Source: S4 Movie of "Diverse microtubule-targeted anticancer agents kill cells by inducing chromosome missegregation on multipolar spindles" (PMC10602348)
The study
The authors ask how low doses of microtubule-targeted cancer drugs (such as paclitaxel and vinorelbine) affect mitosis and the fate of daughter cells, using cultured human cells and patient biopsies.

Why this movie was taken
It is one of four example movies illustrating categories of cell division scored in timelapse recordings. The cells are MCF10A, a human breast epithelial line, carrying doxycycline-inducible Plk4 (its overexpression can produce extra centrioles). They stably express histone H2B-mNeonGreen (chromosomes, green) and mScarlet-tubulin (microtubules, expected in red; little or no red is evident in the first and last frames). The series included cells with or without doxycycline and with or without 1 nM paclitaxel or 1 nM vinorelbine; which treatment this cell had is not stated. Single panel, widefield fluorescence, 40x objective, five z-planes 2 µm apart, acquired every 4 to 5 min in recordings of up to 72 h. There are 51 frames; no clock or scale bar is visible in the first and last frames.

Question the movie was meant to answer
How does this cell go through mitosis, how are its spindle and chromosomes arranged, and what does the division produce?

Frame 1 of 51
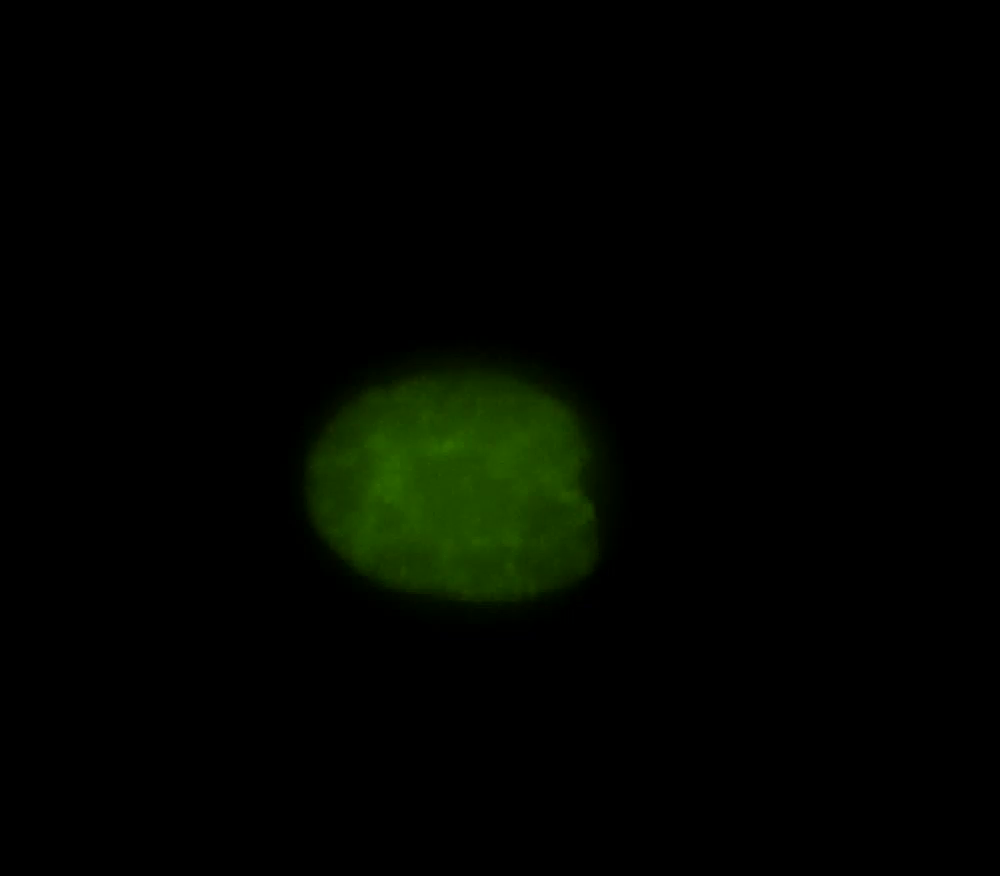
This MCF10A breast epithelial cell is still in interphase: its H2B-mNeonGreen-labelled chromatin is decondensed and fills a single smooth-edged oval nucleus, with only faint denser patches and no separate chromosomes. The sharp boundary suggests that the nuclear envelope is intact. As the cell was chosen for its division, it is probably in G2 with replicated DNA, though H2B alone cannot prove that. One side of the nucleus is notched; such dents can form where centrosomes and their microtubules press on the envelope, but mScarlet-tubulin is too faint here to test this.

Normally, two centrosomes separate and organise a bipolar spindle, whose microtubules capture the paired kinetochores of each chromosome. Unattached kinetochores keep the spindle checkpoint on; once it is satisfied, separase cuts cohesin and sister chromatids move to opposite poles.

The experiment challenges this geometry in two ways. Excess Plk4 can produce extra centrioles, and so extra poles, while 1 nM paclitaxel or vinorelbine perturbs microtubule dynamics, which can produce or maintain additional poles. This cell's treatment is not stated, so the question is whether its chromosomes form one plate or several arms, how long they take to align, and how many daughter nuclei result.

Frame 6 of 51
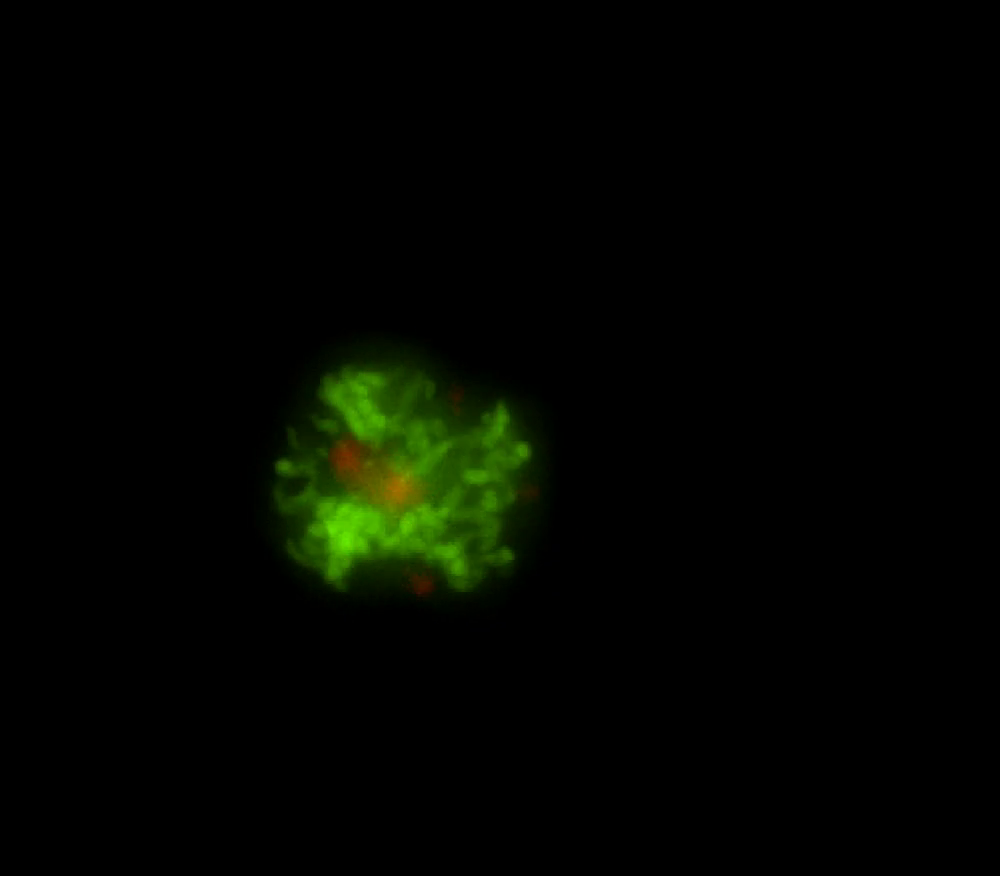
The cell has entered mitosis with what looks like more than two microtubule-organising centres. Over about 20-25 min its chromatin condensed, first as granular patches and then as separate prophase threads inside a still-rounded outline, as expected when Cdk1 activates condensins. The nuclear envelope then probably broke down within one frame interval: the smooth outline is gone, chromosomes are scattered in irregular clumps, and tubulin foci now lie among them.

Just before this, mScarlet-tubulin foci appeared at the nuclear margin, one beside the notch, supporting the idea that a centrosome pressed there. Now two bright foci lie close together amid the chromosomes, a third sits in an indentation at their edge, and two fainter ones may lie on another side. Maturing centrosomes recruit γ-tubulin and nucleate more microtubules, which explains the brightening. Chromosomes parted around several foci suggest an early multipolar spindle. Extra centrioles from Plk4 would fit, but drug-induced acentriolar poles remain possible, since tubulin does not mark centrioles.

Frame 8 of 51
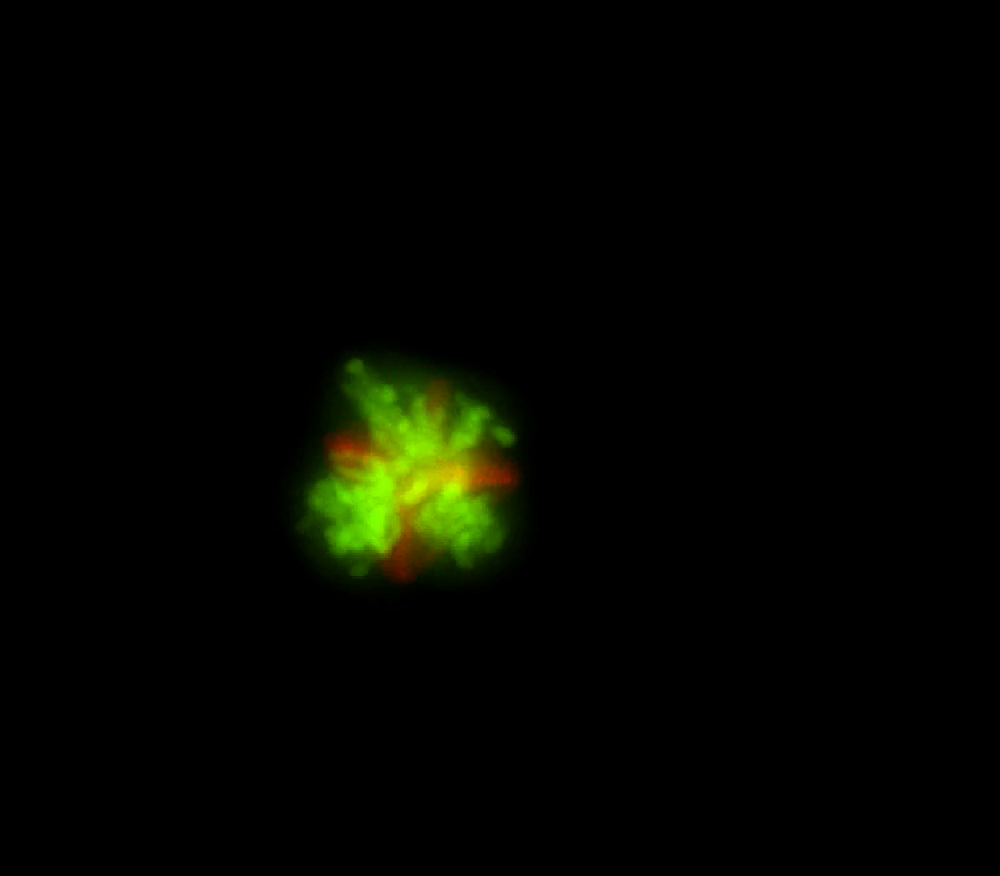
The cell is now building a multipolar prometaphase spindle. Within about 8-10 min, mScarlet-tubulin has reorganised from compact foci into at least four tapered bundles, with their poles at the edge of the chromosome mass and their microtubules pointing inward. The two faint foci noted earlier strengthened and became poles, so they were real organising centres. The focus that lay amid the chromosomes persisted briefly, but is no longer distinct: it may have joined another pole, or be a fifth pole seen end-on.

The chromosomes have drawn into a smaller area and gathered in the gaps between poles, forming four uneven arms that meet centrally. This fits kinetochore capture: sister kinetochores attached to two neighbouring poles settle between them, so each pole pair sets up its own partial plate. Outward pushing by kinesin-5 (Eg5) probably helps spread the poles. One chromatid may also be held by two poles (merotely), an error the checkpoint detects poorly. Stray chromosome ends show that alignment is incomplete.

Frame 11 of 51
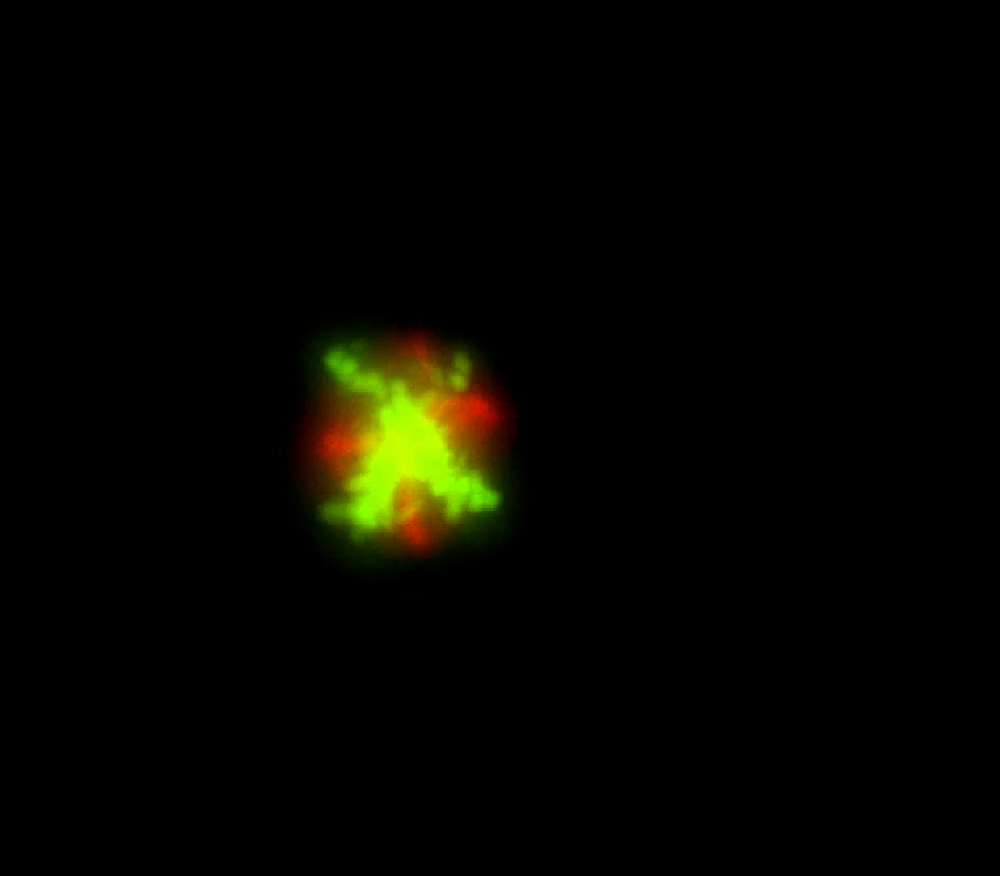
The multipolar spindle has matured toward a metaphase-like state, with four poles persisting over these 12-15 min. Most chromosomes have packed into a dense central junction with narrower arms between neighbouring poles, as expected when kinetochores gain opposed attachments and are pulled into partial plates. No separate fifth pole has emerged, which favours four, although one seen end-on behind the chromatin cannot be excluded.

The arms are unequal: the gap between the weakest pole and the neighbour now closest to it holds only a small chromosome group, separated from the main mass. These chromosomes may form a tiny plate of their own, or be unaligned and still sustain the checkpoint. The two poles have drawn somewhat closer, which could be early clustering by the minus-end motors HSET (KIFC1) or dynein, or just spindle tilt; they remain distinct. No sister separation is visible about 20-25 min after probable envelope breakdown, so the cell appears still to be before anaphase.

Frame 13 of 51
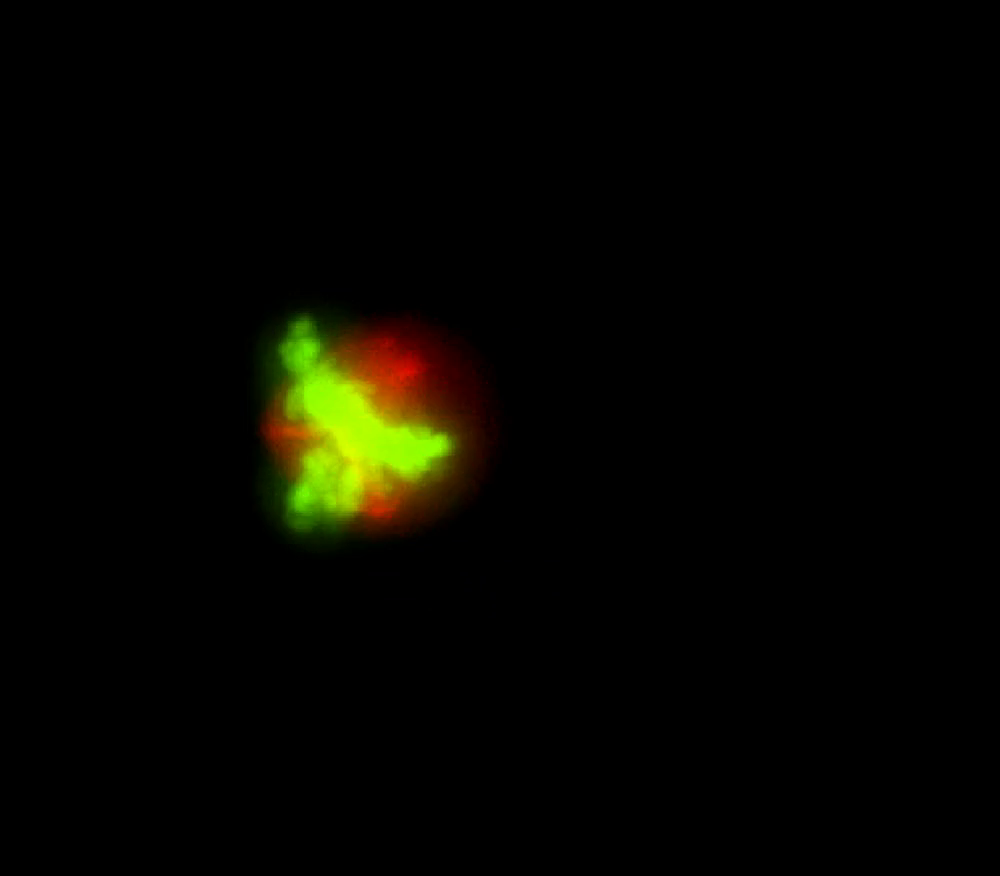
The spindle is simplifying from four poles toward three, probably by pole clustering. The small chromosome group between the two neighbouring poles went first: within one interval it was no longer distinct, with only faint chromatin left near the main mass. By the next interval those poles had merged into one broad, still uneven tubulin focus. This strengthens the earlier suggestion of clustering, with HSET or dynein sliding antiparallel microtubules as likely drivers, although tilt could exaggerate the convergence.

With that gap closing, the chromosomes have regrouped into a roughly three-armed plate. A thick, bent bar faces the broad pole, and a looser arm lies between the other two poles, where it may be tilted or less well aligned. A small clump at one arm's end is still barely joined. The spindle also now sits off-centre in the rounded cell, so cortical pulling may be unbalanced. About 28-35 min after probable envelope breakdown, no clear sister separation is visible; the checkpoint may still be active.

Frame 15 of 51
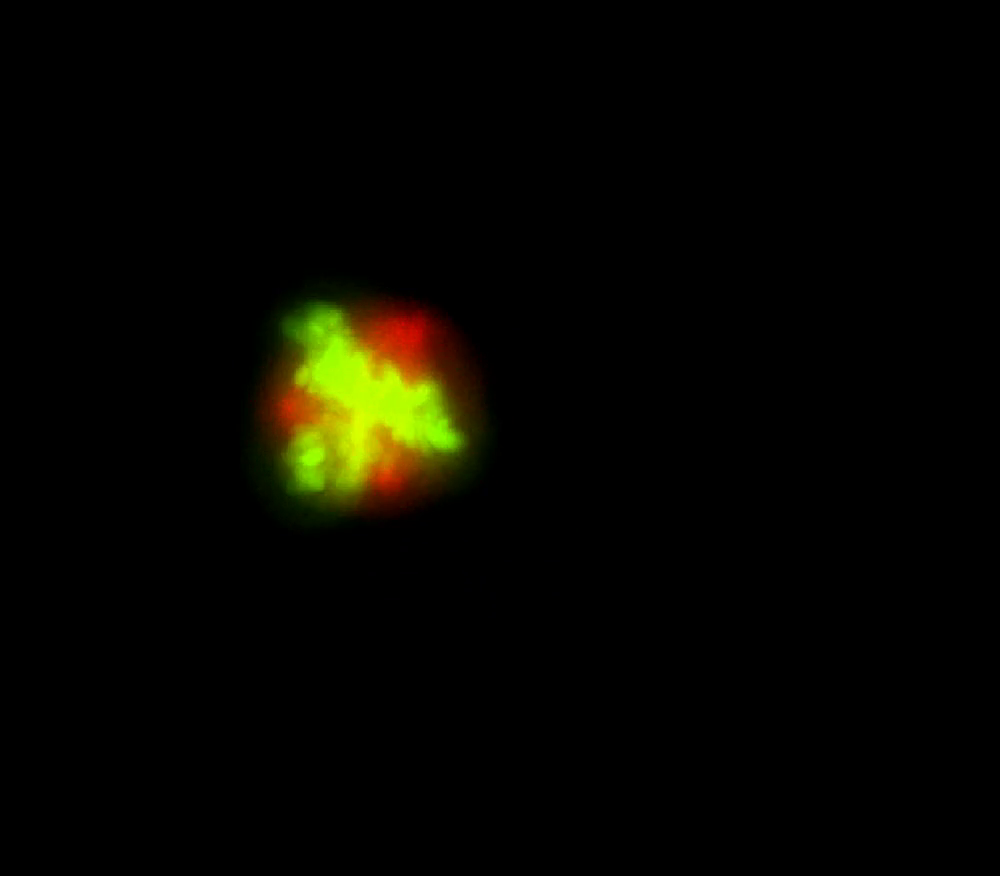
The cell is holding a tripolar spindle in a metaphase-like state. The pole left by the earlier convergence has not separated again over these 8-10 min, which strengthens the case for true clustering rather than tilt. Yet it has not tightened: its tubulin focus remains the broadest of the three and has enlarged, as expected if two organising centres now sit side by side and pool their microtubules. The other two poles stay apart, so clustering has so far stopped short of a bipolar spindle. MCF10A cells are known to cluster extra centrosomes inefficiently, a limit attributed to E-cadherin (PMC5748979); the chromosome arm between the poles and opposed kinetochore tension may also keep them separated here.

The chromosomes now form a clearer Y. The small clump at the end of the long bar first stretched into a thin rod, then became broader and more continuous with the bar, suggesting late incorporation into the plate. The third arm remains loose: a narrow strip runs from the junction, with a clump beside it, nearer one pole. This could be a tilted plate or poorly aligned chromosomes; there is no coordinated poleward movement to indicate anaphase. The spindle is also better centred, probably through rebalanced cortical pulling. About 36-45 min after probable envelope breakdown, checkpoint signalling may still be delaying separase.

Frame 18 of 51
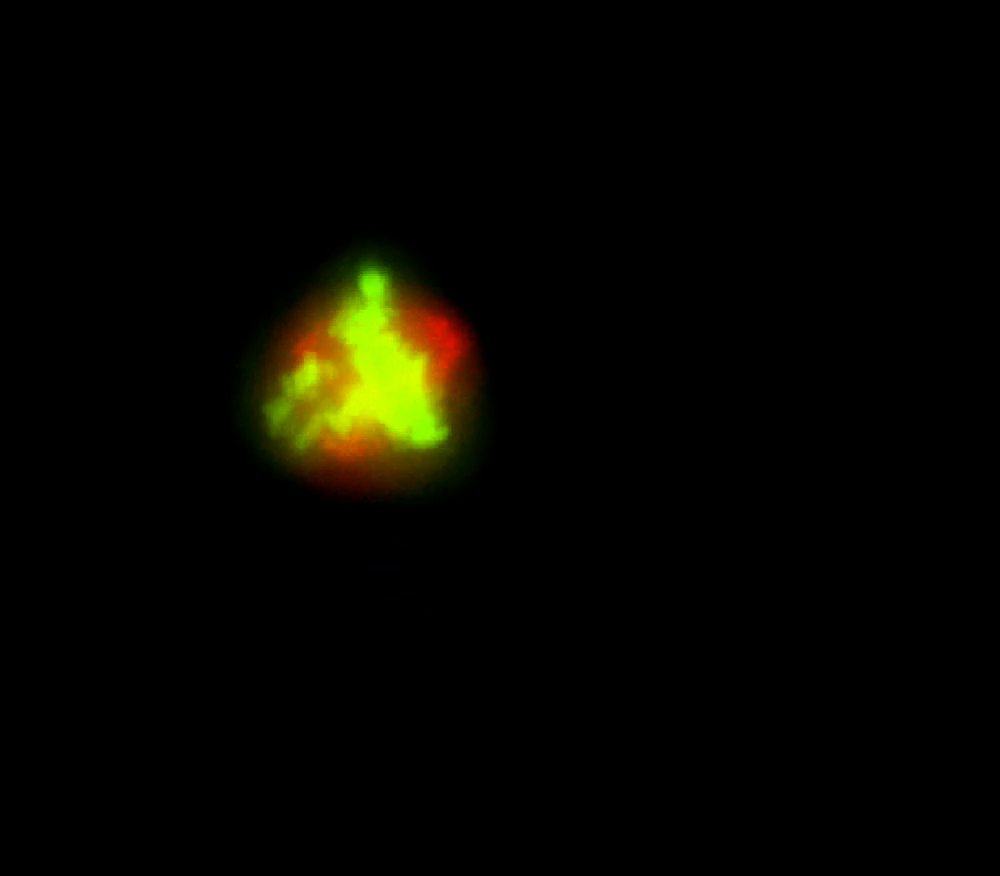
The tripolar spindle is turning as a unit while the cell remains in a prolonged, metaphase-like state. All three poles and the long chromosome bar have rotated the same way by about 30°, mostly over the first two intervals, without any pole joining another. Cortical dynein pulling on astral microtubules is a likely driver, as in spindle orientation elsewhere.

The long bar stays compact, but the third arm has not consolidated. Its strip from the junction shortened, and its outer chromosomes loosened into strands, then lay beside one pole with tubulin filling the gap between them and the main mass. They may be poorly attached chromosomes, or a tilted plate curving around spindle microtubules. The bar's outer end briefly forked and then became a single knob, more like chromosome jostling than sister separation.

No coordinated poleward movement is visible about 48-60 min after probable envelope breakdown, longer than many unperturbed epithelial cells need. Unattached kinetochores in the loose group could be sustaining the checkpoint, though this movie has no checkpoint marker.

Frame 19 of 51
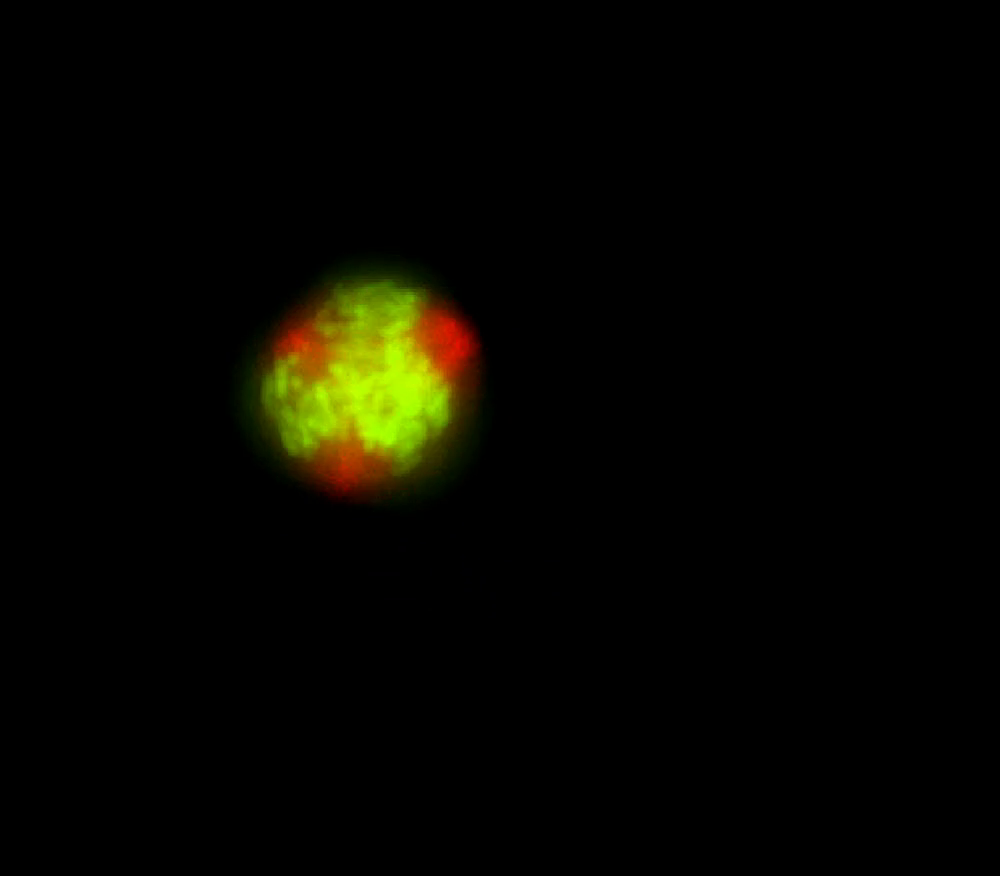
The cell has probably just entered anaphase on a tripolar spindle, about 52-65 min after probable envelope breakdown. Within one interval all three chromosome arms lost their compact form together: the long bar and its terminal knob broadened into a loose mass of strands, as did the previously ragged third arm. Such synchrony fits APC/C activation and separase cutting cohesin throughout the cell, releasing sisters toward the two poles flanking each arm. Cohesion fatigue or a tilting plate could also broaden an arm, but would less readily affect all three at once.

The poles have become clearer and two lie further out, consistent with early spindle elongation. Because the loose arm joined in, it was more likely a tilted or curved plate than a wholly unattached group, although individual misattachments remain possible. The chromatin is still continuous across the centre, so three separate sets have not yet formed. Three-way segregation would normally give unequal, aneuploid sets.

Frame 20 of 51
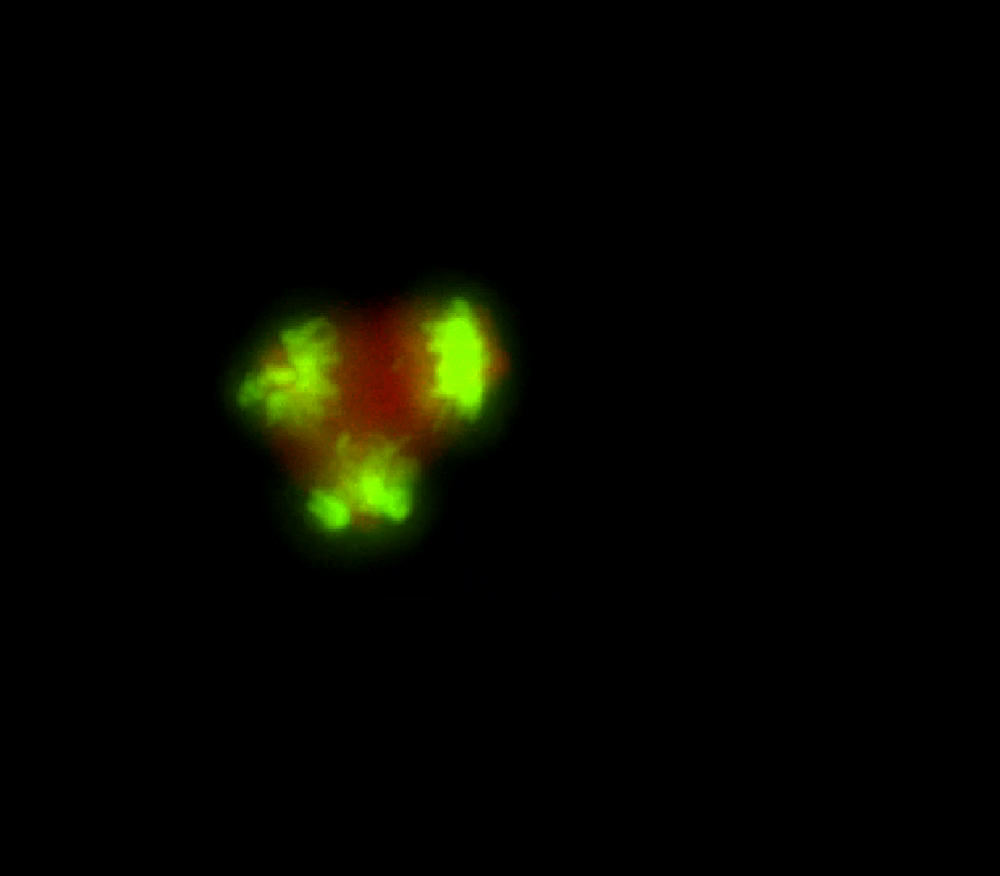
The cell has entered anaphase and divided its chromosomes among all three poles, which confirms the onset suspected one frame ago. Within a single 4-5 min interval, about 56-70 min after probable envelope breakdown, the continuous chromatin split into three sets. This speed and synchrony fit separase-driven loss of cohesion better than gradual cohesion fatigue.

The poles have dimmed to small tubulin caps beyond the chromosomes, while diffuse tubulin now fills the space between the sets, as expected when kinetochore fibres shorten and midzone microtubules assemble. The cell has become three-lobed, with its edge dipping between the sets. These are probably early furrows, positioned by RhoA activation near each midzone.

The sets look unequal. One is a compact bar, one is ragged with chromosomes curving around its pole, and the third has two clumps flanking its pole plus fainter chromatin trailing toward the centre. Each pole collects sisters from two arms, which could explain the clumps; merotelic attachments could cause the trailing. Tilt prevents counting chromosomes, but aneuploidy is likely.

